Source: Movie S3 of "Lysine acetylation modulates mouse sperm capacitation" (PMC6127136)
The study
The authors ask whether lysine acetylation of proteins plays a part in capacitation, the changes that make mammalian sperm able to fertilise. They treat mouse sperm with two deacetylase inhibitors (iDACs: trichostatin A and nicotinamide) in medium that does not support capacitation.

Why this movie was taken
It is one of five calcium recordings under different conditions. Non-capacitated sperm from the cauda epididymis of C57BL/6 mice were loaded with the calcium dye Fluo3-AM and attached to laminin-coated coverslips. Colour shows intracellular calcium, from blue (lowest) to red (highest). Here the cells had 10 min in 5 µM mibefradil (label "+ Mb"), a calcium channel inhibitor, before recording. Non-capacitating medium with iDACs ("+ iDACs") was added about a minute after the start, and the calcium ionophore A23187 ("+ IONO", 20 µM), a vitality control, near the end. Single panel, confocal, recorded at 3 frames per second; printed clock 0 to 605 s. No scale bar is visible in the frames supplied.

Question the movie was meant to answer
With mibefradil present, does sperm calcium change after iDACs are added and after the ionophore, and if so when and in which cells?

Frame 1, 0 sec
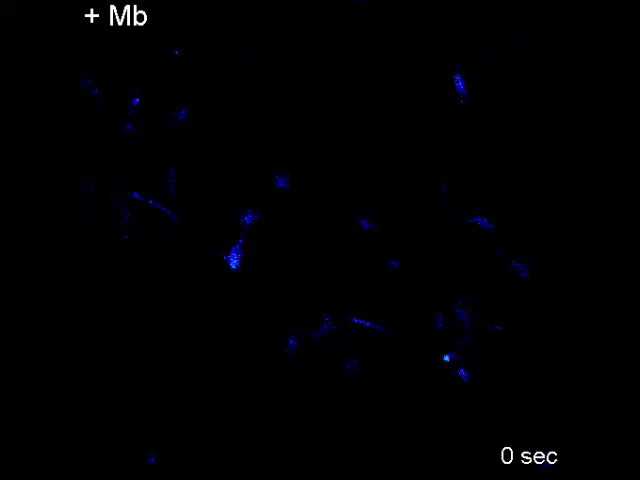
These mouse sperm are holding their calcium low, as expected of cells from the cauda epididymis that have not capacitated. Fluo-3 is near the bottom of its range in nearly all of them, faintly marking compact bodies that are probably heads and a few slender stretches of flagellum, probably midpiece. One head left of centre and a small spot in the lower right cluster are somewhat brighter. Because Fluo-3 is read at a single wavelength, this could mean higher resting calcium, but also more dye or better focus.

In sperm generally, plasma membrane pumps and exchangers expel calcium, while the acrosome and neck hold stores. During capacitation, bicarbonate-driven cAMP/PKA signalling, alkalinisation and hyperpolarisation favour calcium entry, largely through CatSper in the flagellum, preparing the cell for hyperactivation and acrosomal exocytosis.

The experiment asks whether raising protein acetylation can trigger calcium entry without capacitating medium. Mature sperm are essentially transcriptionally silent, so trichostatin A and nicotinamide would presumably act through existing proteins. Mibefradil is best known for blocking T-type channels but can also inhibit CatSper, so a lost response would not identify one channel. The ionophore, which bypasses channels, will later test which cells still hold a calcium gradient and responsive dye. This frame is the baseline, with mibefradil already present.

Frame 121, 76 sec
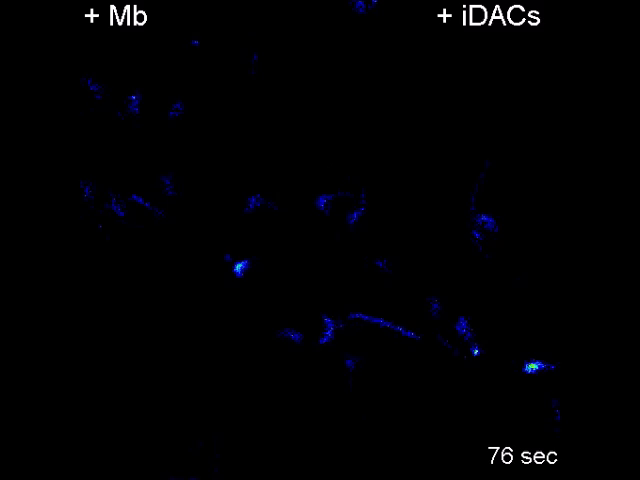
Most sperm still hold their calcium low about 15 to 25 seconds after the deacetylase inhibitors went in, so the population shows no prompt, shared calcium entry with mibefradil present. This is too early to call a block, because inhibitors acting through acetylation would probably need time for the modification to build up.

One cell beside the lower cluster is now clearly brighter in Fluo-3 than its neighbours. A faint cell lay close by shortly after the addition, so this may be a single sperm whose calcium rose, but a loosely held, already bright cell drifting into the focal plane would look the same. The head left of centre had already brightened by 38 seconds, before the inhibitors, so its rise is not a response to them.

Several heads shift and flagellar stretches lengthen or vanish even before the addition, probably because tethered sperm still beat or swing through the confocal plane. Brief changes in single cells therefore need caution.

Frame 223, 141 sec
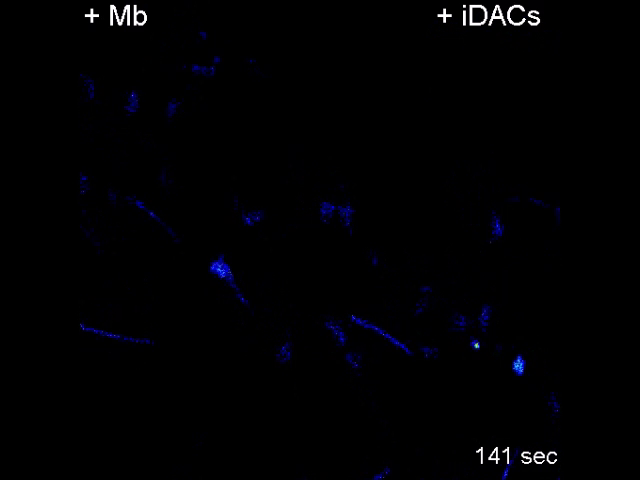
The population still holds its calcium low about 80 to 90 seconds after the inhibitors went in, with no spreading or shared Fluo-3 rise in heads or flagella. That fits mibefradil preventing entry, but also a response still developing, so this recording alone cannot separate them.

The head left of centre brightens until about 109 seconds while it appears narrow, then by 119 seconds becomes broad and dimmer, with its flagellum in view. Mouse sperm heads are flat, so this cell has probably rolled from edge-on to face-on, shortening the dye path through the focal plane; a real calcium fall at the same time remains possible. Its earlier brightening, which I treated as a rise, may therefore also be orientation.

The bright cell beside the lower cluster dims from its peak but stays above its neighbours, so it shows no progressive rise. Flagella keep changing position and curvature, so tethered cells probably still beat or pivot without a lasting calcium increase.

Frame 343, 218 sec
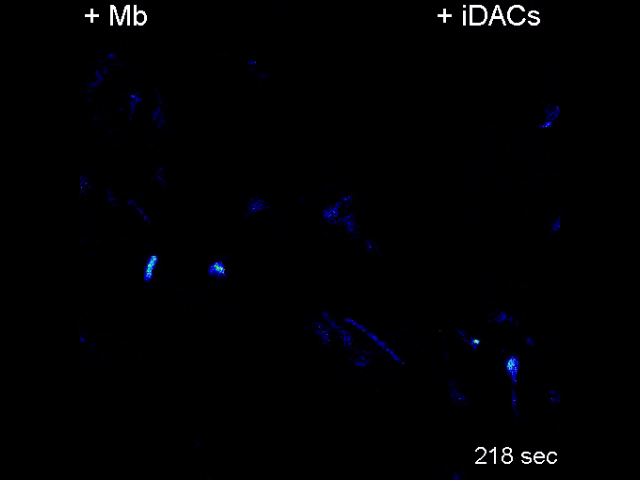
Most sperm still keep their calcium low about two and a half minutes after the inhibitors went in; any increase is confined to two neighbouring cells. One is the head left of centre; the other came into view beside it between 141 and 146 seconds. The newcomer is already bright in Fluo-3 when first seen, as a narrow bar at 146 to 152 seconds, and dims within about two seconds as its head broadens. Both cells then stay dim and broad, mostly with flagella visible, through 205 seconds, and are brighter again by 218.

At that moment the newcomer's head narrows back to a bar, its neighbour's becomes compact, and both flagella leave view. Rolling edge-on, which lengthens the dye path, is therefore the likelier cause, and the newcomer has now gone through the same change in both directions. Two cells brightening together could still mean real calcium entry that also alters flagellar bending, and only persistence across orientations would favour that. The newcomer's flagellum swings toward its neighbour at 179 seconds and back by 192, so it probably still beats.

The bright cell beside the lower cluster now shows its flagellum but no sustained rise, so a shared response is still missing with mibefradil present.

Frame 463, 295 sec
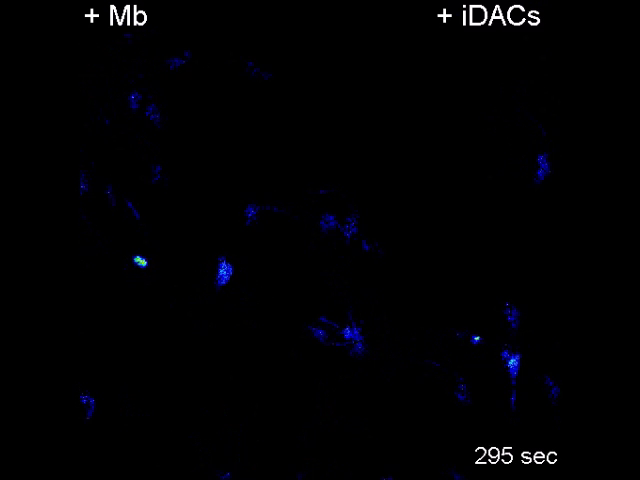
The sperm population still shows no shared calcium rise nearly four minutes after the inhibitors, which strengthens the case that entry is limited with mibefradil present. Without the matching recording lacking the blocker, it cannot show that mibefradil is the reason.

The two neighbouring cells now part ways. The head left of centre loses its bright Fluo-3 peak by 230 seconds as it broadens, brightens again at 256 while narrow, and is broad and dimmer by 295. The newcomer dims as its bar becomes a crescent, then brightens from 269 to 295 as its head looks compact. This favours rolling and tilting over calcium entry triggered in both, though both stay above most cells even when broad, so modestly higher calcium or heavier dye loading remains possible.

The first cell's flagellum swings from one side to the other between 270 and 275 seconds, so it probably still beats against its anchored head. Below these two, one or two sperm pass through between 275 and 283 seconds, changing position from second to second with a flagellum often in view, so they are probably swimming; they brighten and dim within a second or two as the head turns. The bright cell beside the lower cluster holds steady.

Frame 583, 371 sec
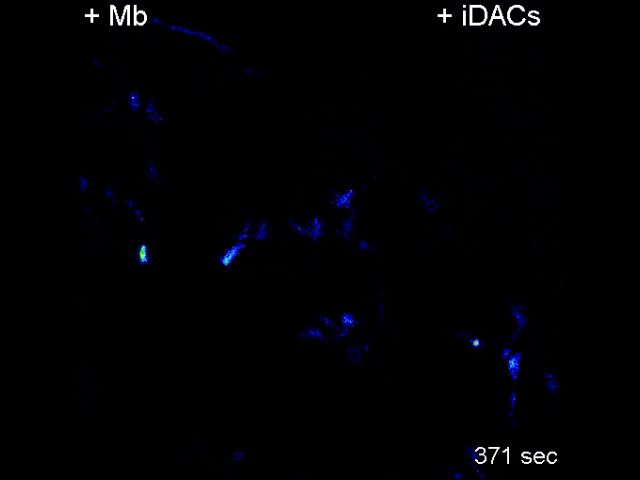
The sperm still show no shared calcium rise about five minutes after the inhibitors, so a merely slow response is becoming less likely, though not excluded. The head left of centre now gives the best view of its flagellum, which stays in the focal plane for most of 307 to 351 seconds and remains dim in Fluo-3. CatSper entry starts in the flagellum's principal piece in other mouse sperm work, so a sustained influx might show there, although so thin a structure holds little dye.

That flagellum sweeps gradually and leaves view for about a second near 345 seconds, just as the head narrows and brightens; it has swung to the opposite side by 358. The head then peaks as a thin bar at 364 to 368 seconds and is a little dimmer by 371. The newcomer dims as it broadens between 326 and 333 seconds, then brightens again as a bar. This repeated pairing supports rolling over calcium entry. Several sperm appear and leave within one or two seconds, including a compact bright one at 357 to 358, while another arrives beside the central pair from about 353, so loosely attached or swimming cells are still passing through. The bright cell beside the lower cluster stays steady.

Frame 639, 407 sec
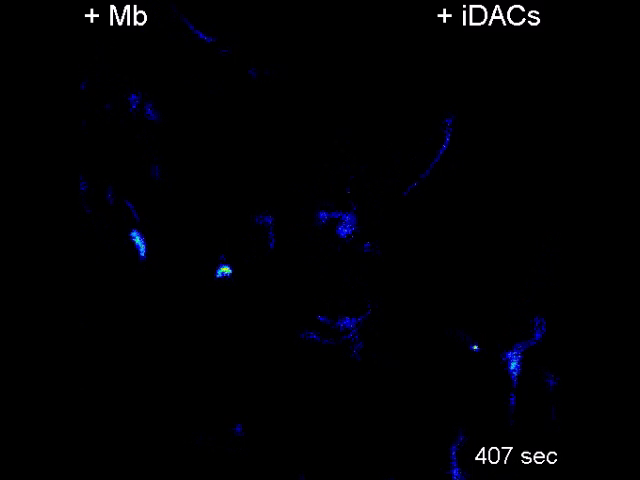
The sperm still hold their calcium low nearly six minutes after the inhibitors, with no shared rise in heads or flagella. Two flagella, one in the right half of the field and one below the lower right cluster, come into the focal plane from about 389 seconds and stay dim to 407, so neither shows a strong sustained influx.

The two brighter neighbours change out of step, which argues against a common trigger. The outer cell broadens and dims at 389 to 395 seconds, brightens as a bar at 400, then broadens and dims again. The inner cell is a bright thin bar by 383, dims for about a second at 388 as its head rounds out, then is bright again as a short cap through 407. So quick a dip fits rolling. Its head has probably tipped upright, keeping a long dye path, but a modest calcium rise in this one cell remains possible.

Flagella near the centre bend and swing between frames. Beating in general relies on dynein and ATP and does not require raised calcium, so these cells can move while their Fluo-3 stays low.

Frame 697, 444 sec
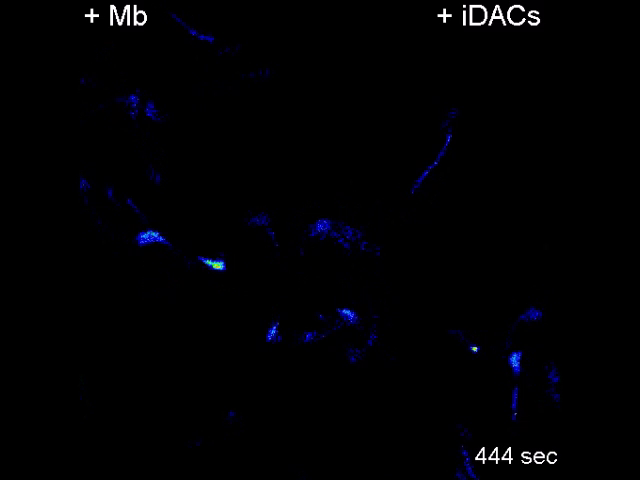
The sperm population still holds its calcium low more than six minutes after the inhibitors, with mibefradil present: no rise spreads through heads or flagella, and the bright cell beside the lower right cluster stays steady.

The inner of the two brighter neighbours weakens my suggestion of a modest calcium rise. Its Fluo-3 falls at 413 seconds as the head broadens, peaks as a thin bar at 426, falls again when broader at 431, and recovers when thin at 437. Reversals within about five seconds, each matched to head shape, fit rolling better than lasting calcium entry, though brief calcium oscillations coupled to movement remain possible. By 444 the head has shifted and its tapered end points toward the outer cell, so its attachment probably allows wide pivoting.

The outer cell stays broad and fairly dim. Its flagellum enters the focal plane from 426 seconds and sweeps toward the inner cell without brightening strongly. The sperm near the lower central cluster at 444 appears abruptly, probably drifting or swimming in.

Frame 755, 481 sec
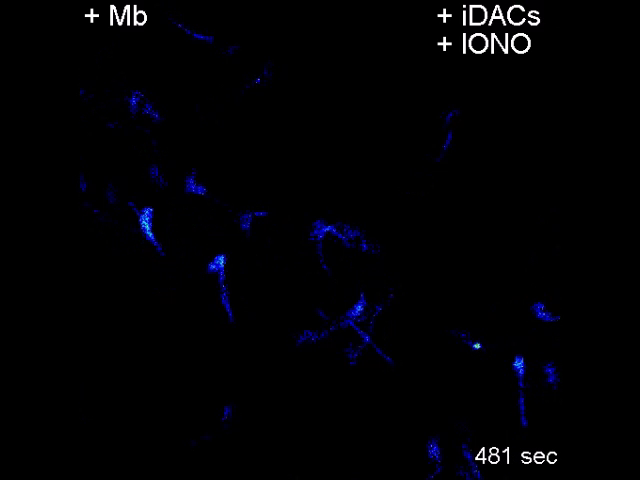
The sperm are just beginning to gain Fluo-3 about 20 seconds after the ionophore label appears at 462 seconds. Outside the few brightest cells, the summed signal is about 1.3 times its level over the previous minute by 474 to 478 seconds and 1.4 times by 481. A23187 carries calcium across membranes without channels, so mibefradil should not block it, and early entry is a likely cause. The gain is still small: part of it is flagella near the centre coming into focus, one of which showed at 453 seconds, before the ionophore.

The two brighter neighbours show no clear ionophore response. The inner cell's bar-shaped head turns by 469 seconds and is broader and dimmer by 474, as its flagellum enters the focal plane. The outer cell brightens while narrow at 469, then dims as it broadens. Both changes again fit rolling.

The sperm seen near the lower central cluster at 444 advances to the inner cell by about 460, passes it by 468, and comes to lie beyond it by 481. Its flagellum trails when visible and its path curves, so it is probably swimming with low Fluo-3. It may have nudged the inner cell, though fluid flow could also have turned it.

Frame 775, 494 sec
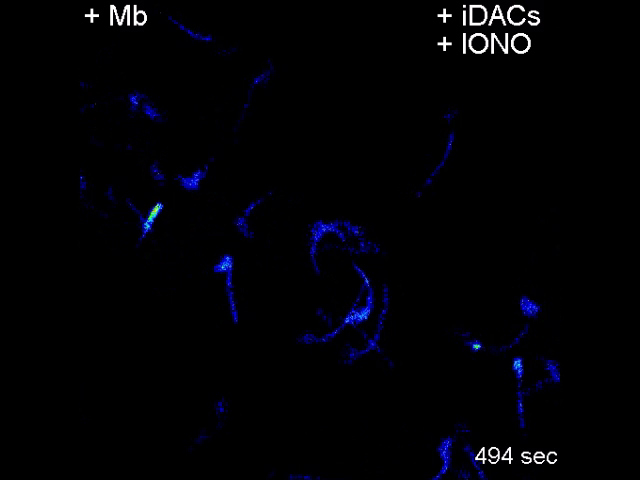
The sperm are now gaining calcium together, about 32 seconds after the ionophore label appeared. Summed Fluo-3 outside the brightest cells rises from about 1.4 to 2.2 times its pre-ionophore level between 481 and 494 seconds, as long stretches of flagellum show near the centre from 485 seconds and dim heads at the upper left brighten in place. Settling into focus may add to this. Calcium entry is the likelier main cause, because the paper's vehicle recording, without inhibitors or mibefradil, shows the same change starting within about 15 seconds of its ionophore label.

The cells are not yet immobile. In other mouse sperm work A23187 raises calcium fast and stops movement completely (PMC5024339). Here an anchored sperm at the lower edge sweeps its long flagellum through the focal plane between 482 and 492 seconds, and a head in the lower right cluster keeps turning, so calcium can climb in the population before beating stops.

The outer of the two brighter neighbours brightens from about 486 seconds, but only as its head narrows to a bar, so rolling remains likelier than calcium entry there. The inner cell stays dim, with its flagellum in view.

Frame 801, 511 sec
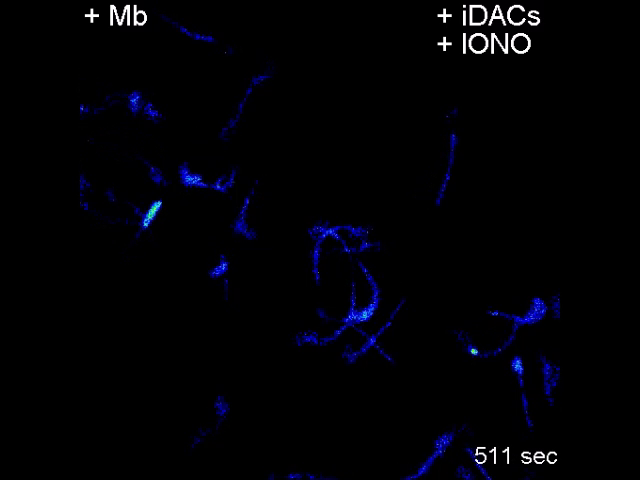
The shared calcium rise continues: about 49 seconds after the ionophore label, summed Fluo-3 outside the brightest cells has gone from about 2.2 to 3.2 times its pre-ionophore level. The flagella near the centre persist and grow longer, and the cells of the lower central cluster brighten along with them. The sperm that swam past the inner neighbour now lies still enough for its head to be followed; it brightens, and its flagellum comes into view from about 500 seconds. Brightening of heads that were already in view argues that focus alone does not explain the change.

The response is uneven. The outer of the two brighter neighbours stays a narrow bar throughout, so orientation changes little, yet its Fluo-3 does not climb. The curved flagellum in the right half of the field also stays about as dim as before the ionophore. These cells may take up less ionophore or expel calcium better, or their dye may respond less.

Movement also continues. A head in the lower right cluster brings its flagellum into the focal plane from 500 seconds and the flagellum then straightens, while the anchored sperm at the lower edge swings over by 511. These cells have not been immobilised.

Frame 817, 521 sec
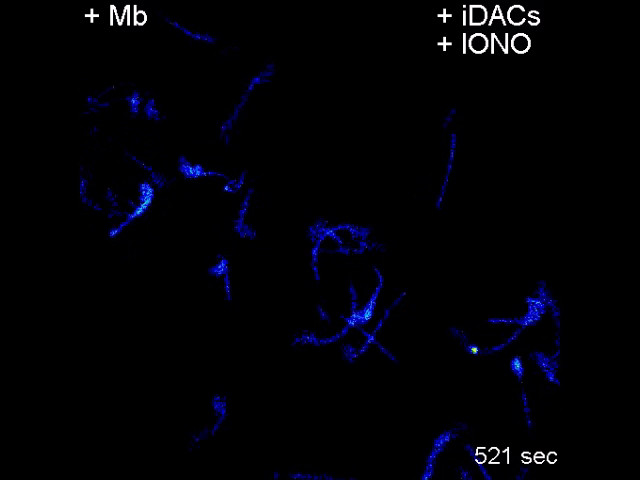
Calcium is still climbing across the sperm about a minute after the ionophore label: summed Fluo-3 outside the brightest cells reaches about 3.6 times its pre-ionophore level by 521 seconds. More flagellum shows in the lower right cluster, and the head near the lower left and the anchored sperm at the lower edge, both faint before the ionophore, are now brighter. This is the response expected of living cells that hold a calcium gradient and working dye, so A23187 is providing its positive control.

The outer of the two brighter neighbours stays a bright, narrow bar through 518 seconds, then broadens and dims by 521 as its proximal flagellum, probably the midpiece, comes into focus. A roll toward face-on explains both changes. Its flagellar Fluo-3 is stronger than in most neighbours; some calcium entry there is possible, but a thick midpiece lying in the focal plane would also look brighter. The small spot in the lower right cluster flickers.

The anchored sperm at the lower edge bends its flagellum into a clear curve, and a flagellum near the centre changes its arc, so bending persists while calcium rises.

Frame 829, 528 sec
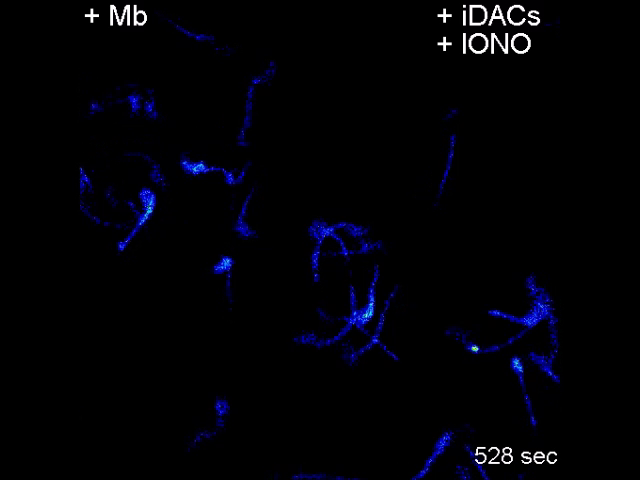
The shared calcium rise is slowing: summed Fluo-3 outside the brightest cells goes from about 3.6 to 3.8 times its pre-ionophore level between 521 and 528 seconds. Ionophore-driven entry is probably approaching balance with pumping and exchange.

The two brighter neighbours do not share it. The outer cell's head stays broad, with its proximal flagellum in focus throughout, yet neither brightens steadily. This weakens the possible flagellar calcium entry I raised at 521 seconds and favours a thick midpiece lying in the focal plane. The inner cell shows how quickly tilt can mimic a calcium signal: its small head brightens at 522 seconds as its flagellum leaves view, dims at 523 as the flagellum returns, and brightens again by 528 as the flagellum fades. Both cells were brighter than most before the ionophore, so they may have begun with more calcium or dye and now have less visible gain to show.

The anchored sperm at the lower edge swings upright by 522 to 523 seconds, then leans back and straightens by 528, so it still moves.

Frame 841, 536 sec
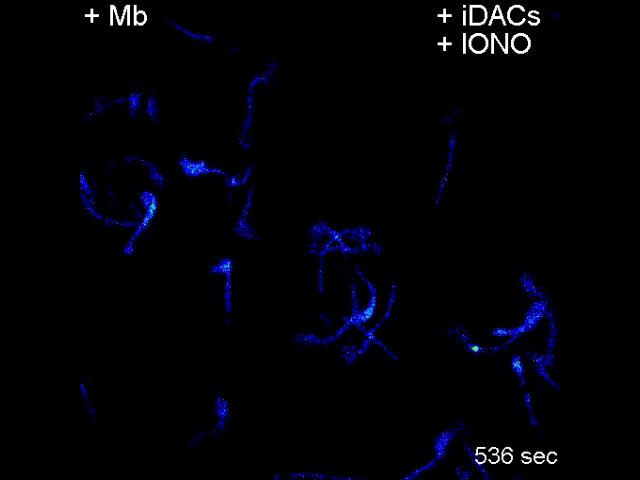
The sperm hold most of the calcium rise they have gained about 74 seconds after the ionophore label, with summed Fluo-3 outside the brightest cells near 3.9 times its earlier level and increasing only slowly. The gain now comes from particular cells: the head near the lower left keeps brightening, and the curled flagellum near the left edge shows more of its arc by 536 seconds. The inner of the two brighter neighbours has its straight flagellum in focus from 530 seconds, and its head stays about as bright with the flagellum in view, so the pairing I described at 528 seconds is looser than I suggested. Neither part of this cell brightens progressively.

Movement continues: flagella near the centre change their arcs and crossings, the anchored sperm at the lower edge shifts its head and bends its flagellum, and a process in the lower right cluster swings down by 536. The axonemes are probably still driving much of this, though passive pivoting may contribute. Raised calcium has therefore not yet arrested these cells, perhaps because it is still below the level that stops beating.

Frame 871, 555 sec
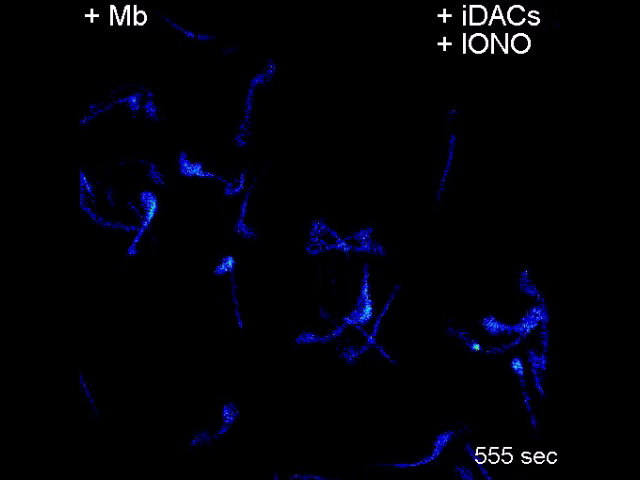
Calcium in the sperm is nearing a plateau about 93 seconds after the ionophore label: summed Fluo-3 outside the brightest cells edges from about 3.9 to 4.3 times its pre-ionophore level. The gain is not only more flagellum in view, because the paired heads at the upper left, visible since the start, keep brightening in place. The curved flagellum in the right half of the field remains dim, so not every cell responds.

Movement persists. In the lower right cluster, what is probably a head alternates between a thin bar at 539 and 551 seconds and a broader shape at 542, 549 and 555. Its thin views are not clearly brighter, so my rolling explanation does not fit every cell; tilt or a shift out of focus could offset the longer dye path. The anchored sperm at the lower edge curves its flagellum upward. These changes fit axonemes that are still driven by dynein, although 3 frames per second is too slow to give a beat rate. The small spot in the same cluster flickers but stays the brightest point.

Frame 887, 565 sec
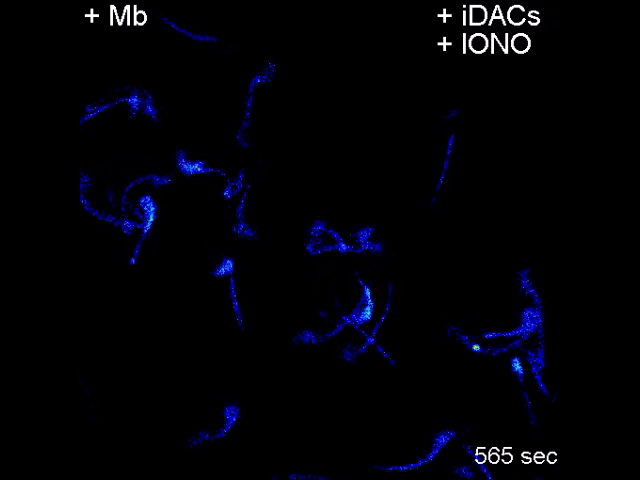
The sperm keep their raised calcium about 103 seconds after the ionophore label: summed Fluo-3 outside the brightest cells stays a little over four times its earlier level, with no further overall increase from 555 to 565 seconds. Entry through A23187 and removal by pumps and exchangers are probably close to balance, although Fluo-3 that starts near its floor and is shown on a fixed scale cannot give the true concentration. A flagellum curled around the outer of the two brighter neighbours shows progressively more of its arc, which could be continued filling with calcium or settling into focus.

Motility continues in some cells. A slender process in the lower right cluster swings down by 562 seconds and back by 564. The process is flagellum-thin and joins a broader body, so what I called a head at 555 seconds may be a midpiece or flagellum. Its width changes would then reflect bending through the focal plane, which explains why its thin views were not brighter. Reversals this quick mean that calcium has not reached a level that arrests this cell.

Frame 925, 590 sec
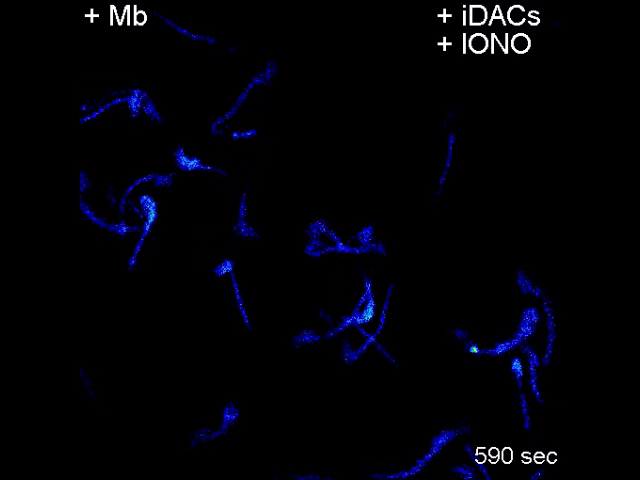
The sperm hold their raised calcium about 128 seconds after the ionophore label, with summed Fluo-3 outside the brightest cells steady at 4.2 to 4.4 times its pre-ionophore level. The paired heads at the upper left are still brightening slowly and are now about twice as bright as before the ionophore. The outer of the two brighter neighbours keeps a similar head shape with its proximal flagellum in focus throughout, yet its Fluo-3 stays level, so orientation is unlikely to be hiding a large rise in that cell.

Movement has slackened. The change between successive frames is now well below its level before the ionophore, which fits calcium slowing the axonemes, although brighter, better focused cells also lower this measure. Some cells still move. In the lower right cluster, the slender process swings down from 582 seconds until it lines up with the small bright spot, while a flagellum beside it bows outward by 586. Above the inner neighbour, a short segment shifts away between 577 and 590 seconds as a nearby flagellum swings across and straightens; it may be part of that flagellum or of another sperm.

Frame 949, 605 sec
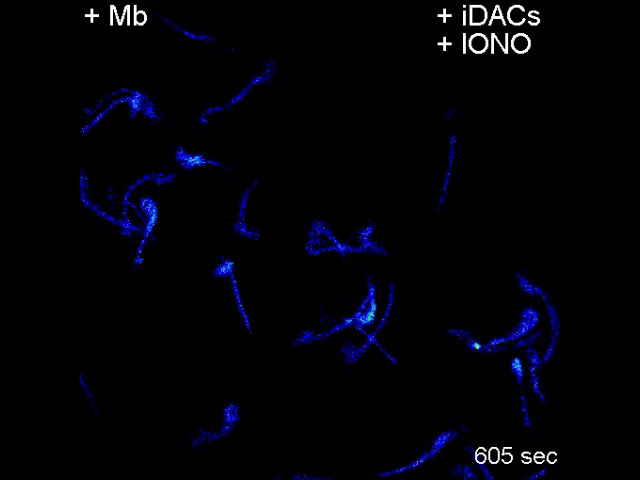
The sperm end the recording with calcium raised by the ionophore, about 143 seconds after its label and nine minutes after the inhibitors. Summed Fluo-3 outside the brightest cells is steady at about 4.4 times its pre-ionophore level, and most sperm now show a head with a long stretch of flagellum. The rise is modest in each cell, uneven, and absent in a few: the inner and outer neighbours and the curved flagellum in the right half of the field are no brighter than before A23187. Most cells therefore had dye that could report calcium and a gradient to drive entry, so the low signal after the inhibitors with mibefradil present reflects little entry rather than unresponsive cells.

Some cells still reverse their flagella, although movement overall has slackened. In the lower right cluster, the outer flagellum swings outward by 597 to 600 seconds and returns by 602. The slender process lifts to expose a fainter strand that still reaches the bright spot, so their alignment at 590 seconds was probably overlap between two sperm. The short segment above the inner neighbour moves off independently and fades by 600 seconds, favouring a separate sperm.

